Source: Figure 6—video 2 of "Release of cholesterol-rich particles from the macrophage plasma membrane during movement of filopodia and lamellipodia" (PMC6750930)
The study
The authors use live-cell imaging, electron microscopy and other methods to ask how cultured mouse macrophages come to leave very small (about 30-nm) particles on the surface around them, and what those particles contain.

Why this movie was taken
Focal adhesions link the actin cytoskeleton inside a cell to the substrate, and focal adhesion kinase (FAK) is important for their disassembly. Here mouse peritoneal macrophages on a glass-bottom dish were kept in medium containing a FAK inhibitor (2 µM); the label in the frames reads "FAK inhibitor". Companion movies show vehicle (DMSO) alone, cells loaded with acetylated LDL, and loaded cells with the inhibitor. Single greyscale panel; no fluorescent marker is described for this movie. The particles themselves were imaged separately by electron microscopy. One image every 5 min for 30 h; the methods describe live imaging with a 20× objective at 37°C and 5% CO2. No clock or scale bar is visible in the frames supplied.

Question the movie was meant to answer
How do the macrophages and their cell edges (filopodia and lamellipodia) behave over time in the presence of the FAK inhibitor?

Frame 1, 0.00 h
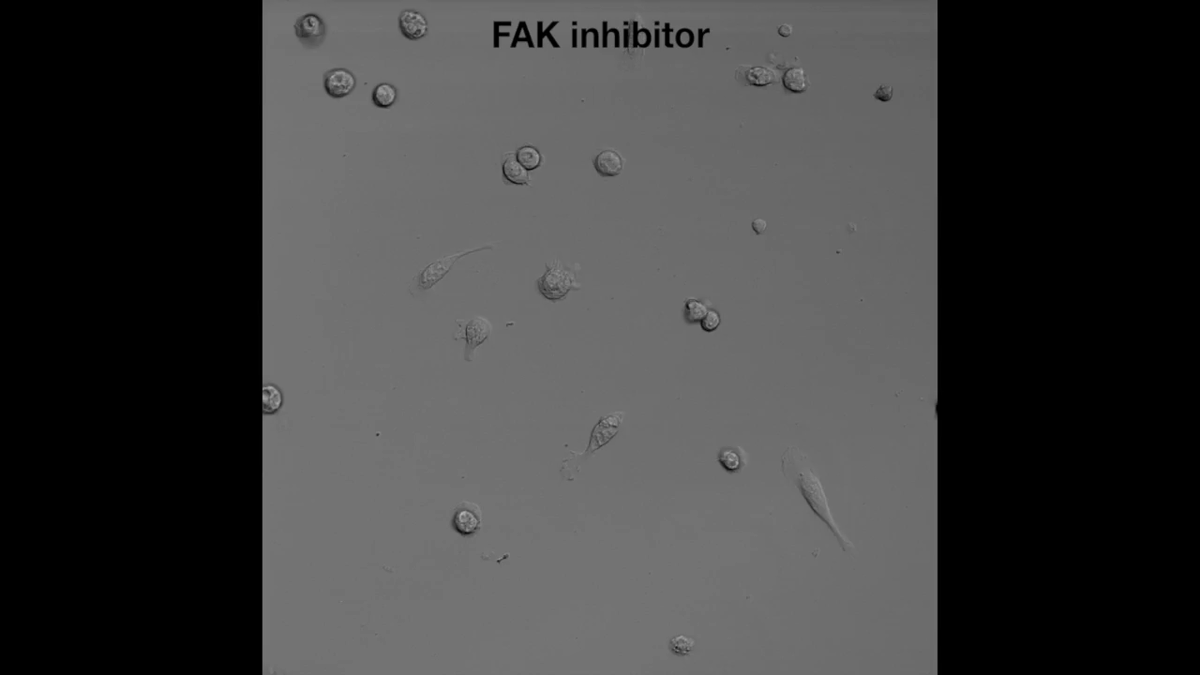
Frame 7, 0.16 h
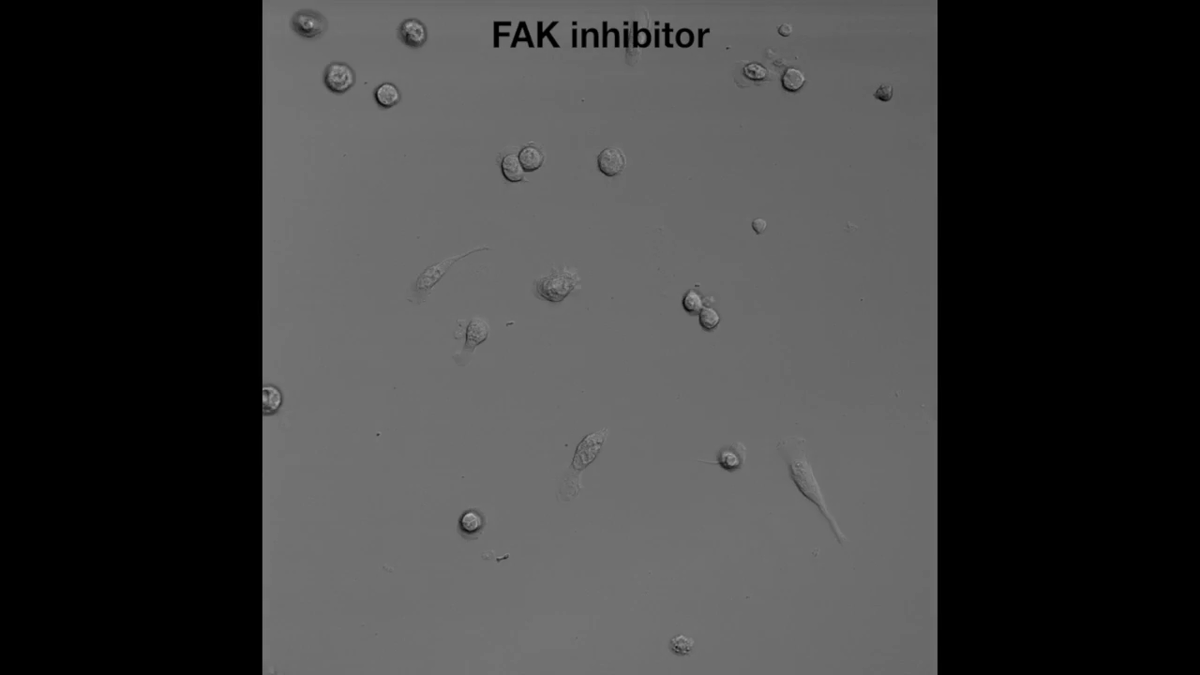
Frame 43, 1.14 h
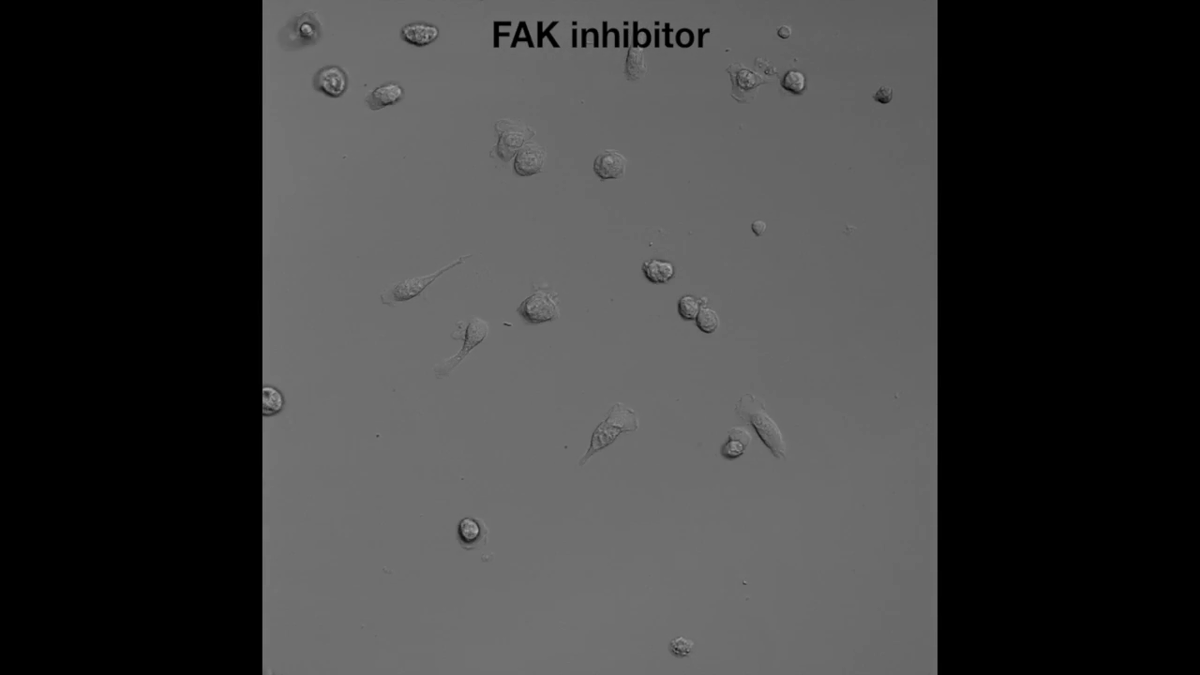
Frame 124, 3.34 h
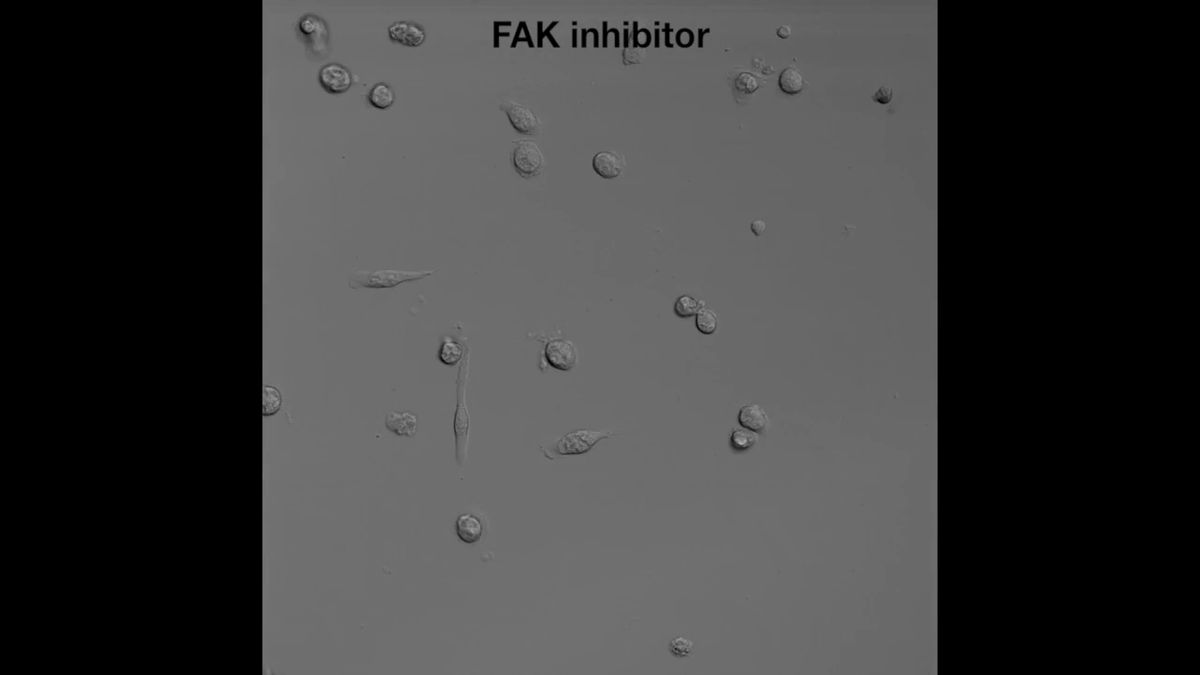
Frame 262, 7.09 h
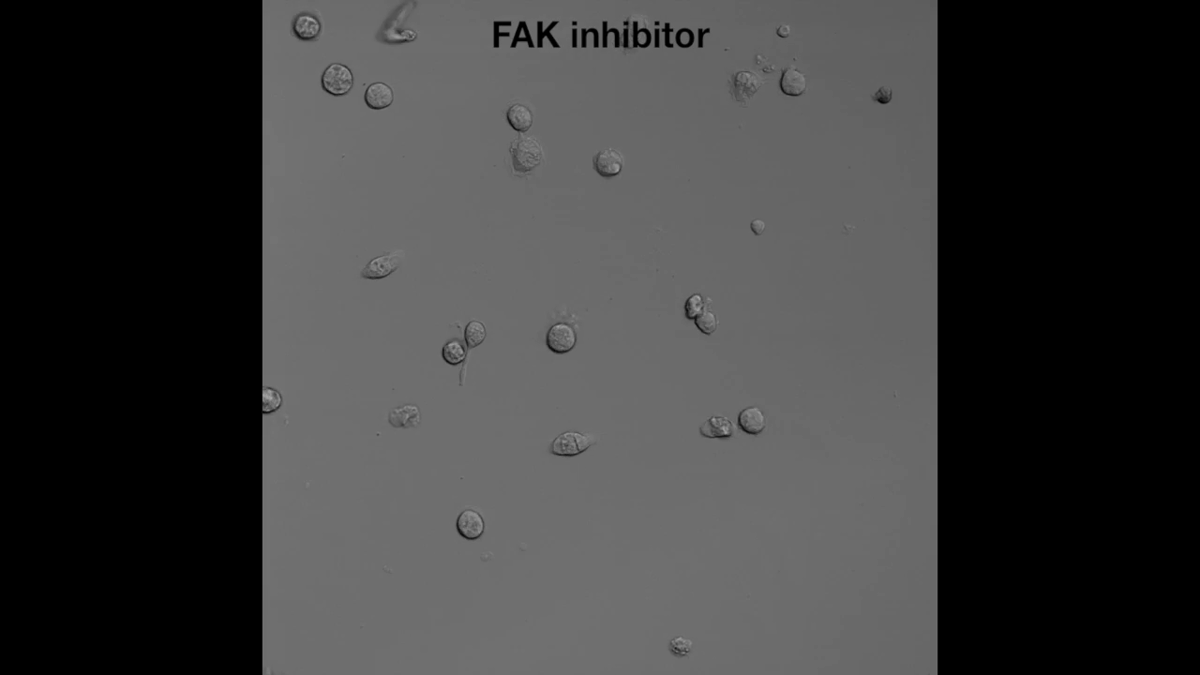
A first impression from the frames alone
A ragged patch on the glass seems to hold one position for the whole movie and outlast the macrophage beside it. Seen: at 0.00-1.14 h a ragged patch sits against this cell's flank. A similar small patch is at nearly the same spot at 3.4 h, through the cell's rounding, blebbing and rupture (12.07 h), and still at 30.00 h next to the ghost. Inference: it may be membrane or adhesion-rich material left on the glass and no longer joined to a living cell, which makes it the best light-microscopy candidate here for the deposits the study asks about. It is partly hidden by the cell around 1.7-2.6 h, so continuity is not proven, and 30-nm particles cannot be resolved.

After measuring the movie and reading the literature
Speck on glass persists beside a dying macrophage
One small speck beside a macrophage stays in place for 30 hours, but it was there from the first image, the undrugged dish has equally lasting specks, and the ragged material attached to it changes, so it is not shown to be membrane the cell left behind.

Whether this patch is membrane left by a macrophage cannot be told from the movie: it has no label, and the tests that could tie the patch to the cell's death were inconclusive.

What is seen is narrower. In this one patch a dark core with a bright rim keeps its place to about one pixel in 348 measured frames, far above background contrast, and in 96% of all frames by a second method. It is present in the first image. A round cell sits on it for about 40 minutes (1.9-2.55 h), and it is at the same pixel when that cell leaves; that it is the same object is inferred. It outlasts the neighbouring macrophage. Its appearance is less constant: it matches its later form poorly before 2 h and better after 12 h.

The ragged lower lobe is not constant. At 2.6-4.1 h its pattern differs from the later one, although the spot was not empty. It resembles the later form already at 6.8-10.3 h, while the living cell lies against it and its shadow falls in the box; after rupture at about 12 h the match is 0.93. Material may thus have been added or rearranged any time between 4 and 12 h. Looking only at the side away from the cell, the match rises from 0.54 to 0.78 when the cell rounds, but neighbouring intervals overlap chance. Deposition by the dying cell is possible, not shown.

Other cells give little support. Of eight cells seen to become ghosts in three movies, two had residue alongside, judged by eye: this one and one in the vehicle movie. Three flecks tracked in the vehicle movie also hold position for 30 h, one of them with no cell near, so persistence needs neither the inhibitor nor membrane. Another ragged clump in the present movie held position in only 49% of frames.

The link to the paper's 30-nm particles is weak. In two correlative figures dense lawns lie where the live image looks blank. Texture over one such lawn was 0.29 and 0.56, against 0.21-0.39 on blank glass; the higher value lies between two cells.

The figures opened for this experiment show lawns, not this patch, and the passages read do not mention it. Material left by moving macrophages is the source paper's own result, and residue left by dying cells was reported in 2025 (PMC12528690). What remains is one lasting speck of unknown nature. A membrane dye, annexin and SEM at this spot would settle it.

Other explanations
1. Wholly inert pre-existing debris (about 22%). FOR: there at frame 1; like flecks in DMSO away from cells. AGAINST: the lobe changes, though a passing cell could rearrange debris.
2. Wholly macrophage membrane or adhesion remnant, core laid down before filming (about 13%). FOR: beside a cell at frame 1; lobe touches that cell; survives a round cell crossing. AGAINST: no deposition seen; flecks occur without cells.
3. Visible form of the 30-nm lawn (about 3%). AGAINST: in two correlative figures dense SEM lawns lie where the live image looks blank. Texture in one field: 0.29 and 0.56 over lawn, 0.21-0.39 on blank glass, 5.9 on a cell. The 0.56 exceeds blank; it is between two cells' halos. Boxes were placed by eye and those dishes were iridium-coated, so the comparison is indirect.
4. Part of the living round neighbour or a video artefact (about 2%). AGAINST: the core does not move with that cell; 371 distinct images.
FAK-inhibitor effect: not testable from one dish per condition, and lasting flecks also occur in DMSO.

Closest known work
PMC6750930 (source, opened in passages): living macrophages leave membrane on the substrate. Same idea; differs in 30-nm size and electron-microscopic identification.
PMC12528690 (opened in passages): dying cells leave an adherent 'footprint of death' in 80-99% of apoptotic A431, HUVEC, MEF and HeLa cells. Possibly the same for the lobe; differs because here it is one unlabelled macrophage, death type and timing of deposit are unproven, and only 2 of 8 sites show anything.
What is left as new: at most one 30-h unlabelled record of a lasting patch beside a dead macrophage; no new mechanism.
PMC11473597, PMC7617726 (not opened, abstracts): migrasomes; no retraction-fibre chain seen here.

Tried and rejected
My first draft held that the lobe was absent at 3.5-4.1 h and left at the time of death. A repeat with a matched null and with the half away from the cell did not give a clean step, so that is withdrawn to a possibility.
Static-texture counts (28 FAK inhibitor, 38 DMSO, 11 acLDL, 22 acLDL + inhibitor) include cell edges and cannot compare treatments. First version returned nothing.
Darkest point in a wider box was captured by the cell's shadow in frames 1-67 and 200-380. Lobe SD over time was contaminated by the cell.
Death-site survey: of ten sites viewed, eight went from cell to ghost; 690,305 had granules before death and was not counted as a remnant; two others were not deaths in view. Judged by eye, unblinded.
Not possible here: membrane or annexin label, SEM of this spot.

